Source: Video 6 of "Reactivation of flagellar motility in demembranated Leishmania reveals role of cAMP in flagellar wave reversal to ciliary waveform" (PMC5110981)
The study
The authors strip the membrane from Leishmania donovani promastigotes, a flagellated parasite, with detergent, add ATP, and examine the flagellum by fast video microscopy. Membrane-intact live cells are filmed separately for comparison.

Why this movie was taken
It shows a wild-type (AG83) cell extracted for about 30 s in 0.1% Triton X-100 and then given 1.5 mM ATP in the same medium, at about 24 °C; no other compound is listed for this movie. Single panel, differential interference contrast, 40X objective, no fluorescent marker; grey levels show only optical contrast. The cell has a cell body and one flagellum. Acquired at 200 frames per second (5 ms per frame) and played at 1/20 of real time (10 frames per second). The file has 971 frames but only about 198 distinct ones, so many are repeats. No clock is printed. Scale bar 10 µm.

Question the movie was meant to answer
What do the flagellum and cell body do after extraction and ATP addition; if there are any bends or waves, where do they start, which way do they travel and what shape do they have?

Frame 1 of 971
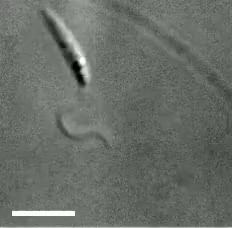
This is a Leishmania promastigote reduced to its cytoskeleton, with a spindle-shaped body about 13 µm long and a single flagellum leaving its anterior end. The body has kept its shape after detergent, probably because the corset of microtubules beneath the membrane survives extraction. The flagellum contains a 9+2 axoneme alongside a paraflagellar rod. Dyneins burn ATP to slide neighbouring doublets, and structural links convert that sliding into bending.

In live trypanosomatids, symmetric waves usually run from tip to base and pull the cell flagellum-first, while asymmetric, cilium-like bends from base to tip reorient or reverse it. Permeabilising the membrane lets the cell's own ATP and soluble regulators escape, so the added 1.5 mM ATP tests what the axoneme can do by itself: whether it beats, and which end starts the wave.

Here the flagellum holds at least two bends of opposite curvature, a deep one in its middle part and a shallower one toward the tip. Its basal stretch is too faint to trace, probably because it runs along the direction in which DIC gives least contrast, so it is not a gap or a detachment. Opposed bends fit an axoneme caught mid-wave, but a stalled or rigor axoneme could also be curved, so one frame settles neither activity nor direction of travel.

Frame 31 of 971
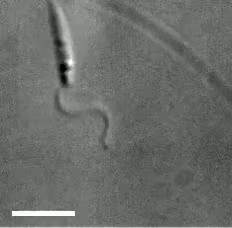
The reactivated axoneme is beating, and its wave runs from tip to base. Over about 15 ms of real time, the deep mid-flagellar bend travelled some 3–4 µm, over 200 µm/s, and now sits just ahead of the cell body. The distal bend followed it by about 3 µm, and the last stretch of the tip is beginning to curve the opposite way. Because the tip and the body's anterior end stayed about as far apart, the bends moved along the flagellum and were not simply carried by drift. This argues against a stalled or rigor axoneme.

Alternating bends fit dyneins on opposite sides of the axoneme taking turns to drive sliding, with that switch starting distally. The apparatus needed to start a wave at the tip has therefore probably survived extraction.

The body turned by about 20° as its anterior end swung sideways about 3 µm, probably in reaction to force from the approaching bend. It has not clearly advanced flagellum-first so far.

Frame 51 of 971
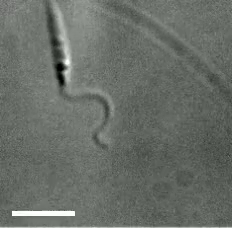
The axoneme has started another bend at its tip while an older one runs out at the base, so it is producing successive bends rather than relaxing from one fixed shape. Over about 10 ms, the slight curl at the tip became a distinct bend about 2 µm from the end. It curves opposite to the large bend ahead of it, which itself moved roughly 2 µm toward the body. That is near 200 µm/s, similar to the earlier interval. This strengthens the case for distal initiation, with opposing sets of dyneins probably taking turns near the tip.

The leading bend flattened on reaching the anterior end of the body. Its curvature probably fades because the proximal axoneme is anchored at the basal body and held in the flagellar pocket, where sliding is restricted. The basal stretch is now traceable to the body, showing the flagellum is still attached.

The body shifted sideways by only about 0.5 µm, with no clear flagellum-first advance. The new bend is still growing, so wave symmetry remains unsettled.

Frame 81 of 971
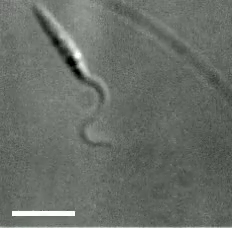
The axoneme is carrying two opposed bends toward the body at once, and the free cell body swings in reaction. In about 15 ms, the bend that started near the tip travelled roughly 2–3 µm proximally and grew into a larger arc. The older bend ahead of it closed to within about 4–5 µm of the anterior end, at a speed still near 200 µm/s. The two are opposite but not equal: the younger, distal bend is about twice as tight and turns the flagellum through roughly 125°, against about 80° visible in the older one. Both sides of the axoneme are clearly active, so this is not a one-sided, cilium-like stroke, but how evenly they contribute needs a full beat to judge.

The sharp opposing bend at the base has disappeared, and the proximal flagellum now continues almost in line with the body. The body turned by about 25°, its anterior end moving some 4 µm sideways while its posterior end swung the other way. This pivoting suggests that it balances flagellar torque through viscous drag and is not firmly stuck along its length. It still makes no clear flagellum-first advance.

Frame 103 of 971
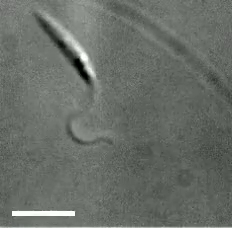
The axoneme has started a third bend at its tip, curved opposite to the one before it, so the distal end is alternating sides as it generates the wave. The last 2 µm, nearly straight about 10 ms ago, now bends against the broad arc behind it. The arc has widened and moved roughly 3 µm farther from the tip along the flagellum, about 300 µm/s. Opposite bends have appeared at the tip some 25–35 ms apart, suggesting roughly 14–20 beats per second if this rhythm holds. Probably the active side of the dyneins switches at the tip, then propagates toward the base.

The older bend has run into the base and flattened, leaving the anterior body curving smoothly into the flagellum. The stretch between it and the arc is faint, as expected where the flagellum turns along the direction of least DIC contrast.

The body turned only about 5° but shifted roughly 1 µm flagellum-first. This is the first hint of pulling expected from a tip-to-base wave, although it could still be recoil within one beat.

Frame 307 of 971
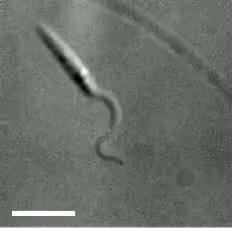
The reactivated axoneme sustains a regular tip-to-base beat with little change in form, so it is initiating bends at its tip again and again, presumably on the added ATP. About 100 ms and nearly two cycles later, the flagellum again carries two opposite bends. A bend that began at the tip travelled almost to the body in about 45 ms, while its successor formed behind it with opposite curvature. Similar shapes recur after roughly 55 ms, or about 18 beats per second, close to the 20–25 reported for tip-to-base beating in live Leishmania [PMC7595685]. The mirrored bends fit alternating dynein activity on the two sides of the axoneme.

The body swung about 30–40° each way within a cycle, and at matching phases it lies just over 1 µm farther flagellum-first per beat. This net gain, some 20–25 µm/s, weakens my earlier recoil explanation: the wave probably pulls the cell, although slow fluid drift could contribute.

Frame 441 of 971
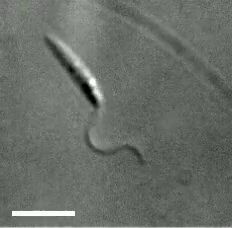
The demembranated axoneme holds a steady tip-to-base beat and does not slip into base-to-tip strokes. Over the roughly 70 ms since the last note, a little more than one cycle, each bend appeared at the tip with curvature opposite to the one before it, moved toward the body and flattened at the base. Similar shapes now recur after about 50–55 ms, or 18–20 beats per second, so there is no sign of failing ATP supply or dynein activity.

The body swung some 20–25° each way, less than the 30–40° of the earlier beats, taking a similar time in both directions, and returned near its starting orientation. Forces on the two sides therefore probably almost cancel over a beat, as expected of a symmetric wave. At matching phases the body lies about 1–1.5 µm farther flagellum-first, so the beat still seems to pull the cell along a fairly straight path. Neighbouring objects did not move, which slightly weakens drift as an explanation, though they may be stuck to the glass.

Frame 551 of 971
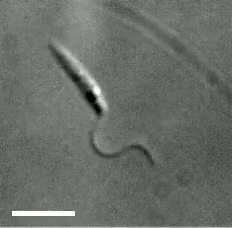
The axoneme completes about one more beat and returns almost to its starting waveform, so ATP-driven bending is still stable after more than a quarter of a second of filming. Over about 55 ms, the bend nearest the body ran into the base, and the opposite bend behind it broadened and followed. The tip meanwhile started a new bend on each side in turn. Nearly mirrored shapes fall about half a cycle apart, which supports similar dynein activity on both sides of the axoneme, at about 19 beats per second.

The body swung a little over 20° and came back while staying nearly straight, even as the flagellum's angle at the base reversed. The subpellicular microtubules probably keep it stiff, so most of the bending stays in the flagellum. At matching phase it lies about 1.5 µm farther flagellum-first, near 30 µm/s, with almost no sideways shift. Neighbouring objects again stayed put, so propulsion by the tip-to-base wave remains the better explanation than drift.

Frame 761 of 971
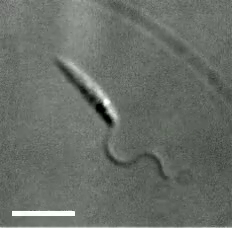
The axoneme has gone through about two more beats over roughly 105 ms, still tip to base, and returns almost to its earlier waveform. The extracted cell therefore still shows no run-down at about 19 beats per second, as expected if ATP is not yet limiting.

The body rocks smoothly, 20–30° each way, with no pause beyond the slowing at each turning point, and the two directions take about half a beat each. It turns fastest, about 15° in 10 ms, when the basal flagellum stands at its steepest angle to the body, and slows as the base comes back into line. Torque on the body is therefore probably greatest when the basal flagellum pulls across its axis, and similar bends from the two sides then cancel it.

The body lies about 2 µm farther flagellum-first, near 20 µm/s, and its tip has closed on a faint round neighbouring object that stayed put. This steady gain again supports propulsion by the wave, in a cell that has been detergent-treated, although the movie does not show how complete the extraction is.

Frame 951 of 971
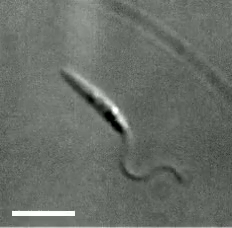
The extracted cell is still swimming flagellum-first on a steady tip-to-base wave. Over about 95 ms, roughly two beats, the body advanced about 2 µm along its own axis, near 21 µm/s. The latest beat took about 50 ms, so dynein-driven bending shows no run-down over nearly half a second of filming.

During that beat each new tip bend opposed the last, and successive bends flattened at the base. The body swung about 15–25° each way, smoothly, again reversing as the basal flagellum came into line with it and the next bend began to tilt the base to the other side.

The long structure alongside and two faint round objects ahead of the cell all stayed put, arguing against bulk drift. The cell moved relative to them: its tip has reached one round object, and the other now lies beside the outer flagellum. Neither was visibly pushed or carried by the beat, probably because they are in another focal plane or fixed to the glass.

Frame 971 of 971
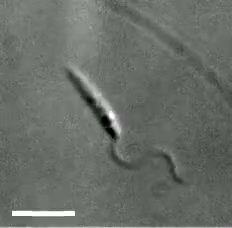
The axoneme is still starting and passing on bends as the movie ends. Over about 10 ms, the bend nearest the body ran roughly 3 µm toward the base and the opposite bend behind it followed by a similar distance, so both still travel at about 300 µm/s. The last micrometre of the tip is just turning the other way, as expected if the active dyneins are switching sides there again.

The body turned about 10°, its anterior end moving nearly 2 µm sideways and its posterior end about 1 µm the opposite way. It made no clearly resolvable advance, but only about 0.2 µm would be expected in this time.

The whole sequence fits an ATP-powered axoneme that starts nearly symmetric waves at its tip and pulls the cell flagellum-first. Whether it does so without any membrane or soluble contents depends on how complete the extraction was, which this movie cannot verify.

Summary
The extracted *Leishmania* cell behaves as an ATP-driven swimmer. Axonemal dyneins probably slide doublet microtubules on alternating sides, and axonemal links convert that sliding into bends. Each captured image is held for ten file frames, so the film covers 98 images and about 0.49 s of real time. New bends arose repeatedly at the tip, ran toward the body at roughly 200–300 µm/s and flattened at the base. Beating was already under way within the first 15 ms. The beat recurred every 50–58 ms, about 18 per second at first and 19–20 later, with no run-down. Live *Leishmania* beat tip to base at about 20–25 per second [PMC7595685], and the companion live cell at about 21, so reactivation recovers a near-normal rate.

The body swung 30–40° each way in the first beats and about 15–30° later, balancing flagellar torque while staying nearly straight, probably stiffened by its subpellicular microtubules. The kymograph's shrinking amplitude combines this real decline with the line crossing a different part of the advancing body. The cell advanced about 10 µm flagellum-first in total, just over 1 µm per beat and 20–25 µm/s, while neighbouring objects stayed put. Its track lay along the mean body axis and turned with it. The wave therefore probably pulled the cell. Some drift cannot be excluded: a companion extracted cell without ATP, its flagellum curved but static, drifted about 4 µm in a similar time, mostly across its axis.

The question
The movie answers this clearly for bend origin, direction and general shape. Bends start at or very near the flagellar tip (frames 51 and 103), travel to the base (1 to 31, 51 to 81) and alternate in curvature. Usually two opposed bends coexist (81, 307, 761, 971); they can differ in size at one instant, but over a beat the mid-flagellum turns about 60° to either side of a nearly straight mean, a nearly symmetric wave about 15 µm long. No base-to-tip stroke appeared in any frame. The body rocks, turning fastest when the basal flagellum is steepest to it, and moves flagellum-first (1, 307, 761, 971).

The movie only partly answers what extraction and ATP do. It begins after both steps, so it shows neither the onset of reactivation nor dependence on added ATP, and it cannot verify complete demembranation. The paper's companion films supply the missing comparison: extracted cells are immotile without ATP.

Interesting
1. The body swing fell by about a third after the first three beats and the mean heading turned by about 12°, yet the flagellum's bending amplitude near the tip and the beat rate held. The beat plane may have rolled slightly, or the cell may have moved relative to a surface. I am confident of the change but not its cause. Imaging at several focal depths would test this.

2. The anterior body keeps dense, high-contrast material throughout, which could be retained organelles or incomplete extraction. That it persists is clear, but what it is remains unknown. Membrane and DNA dyes, with electron microscopy of matched cells, would distinguish these and show whether the flagellar membrane is gone.

3. The beat stayed tip-to-base without switching. The axoneme may hold a stable distal-initiation state once soluble signals are diluted, or half a second may be too short to catch a switch. I am confident of the stability but not its cause. A companion film describes base-to-tip waves after 0.5 µM cAMP, so longer films with graded cAMP, calcium or ATP would test this.

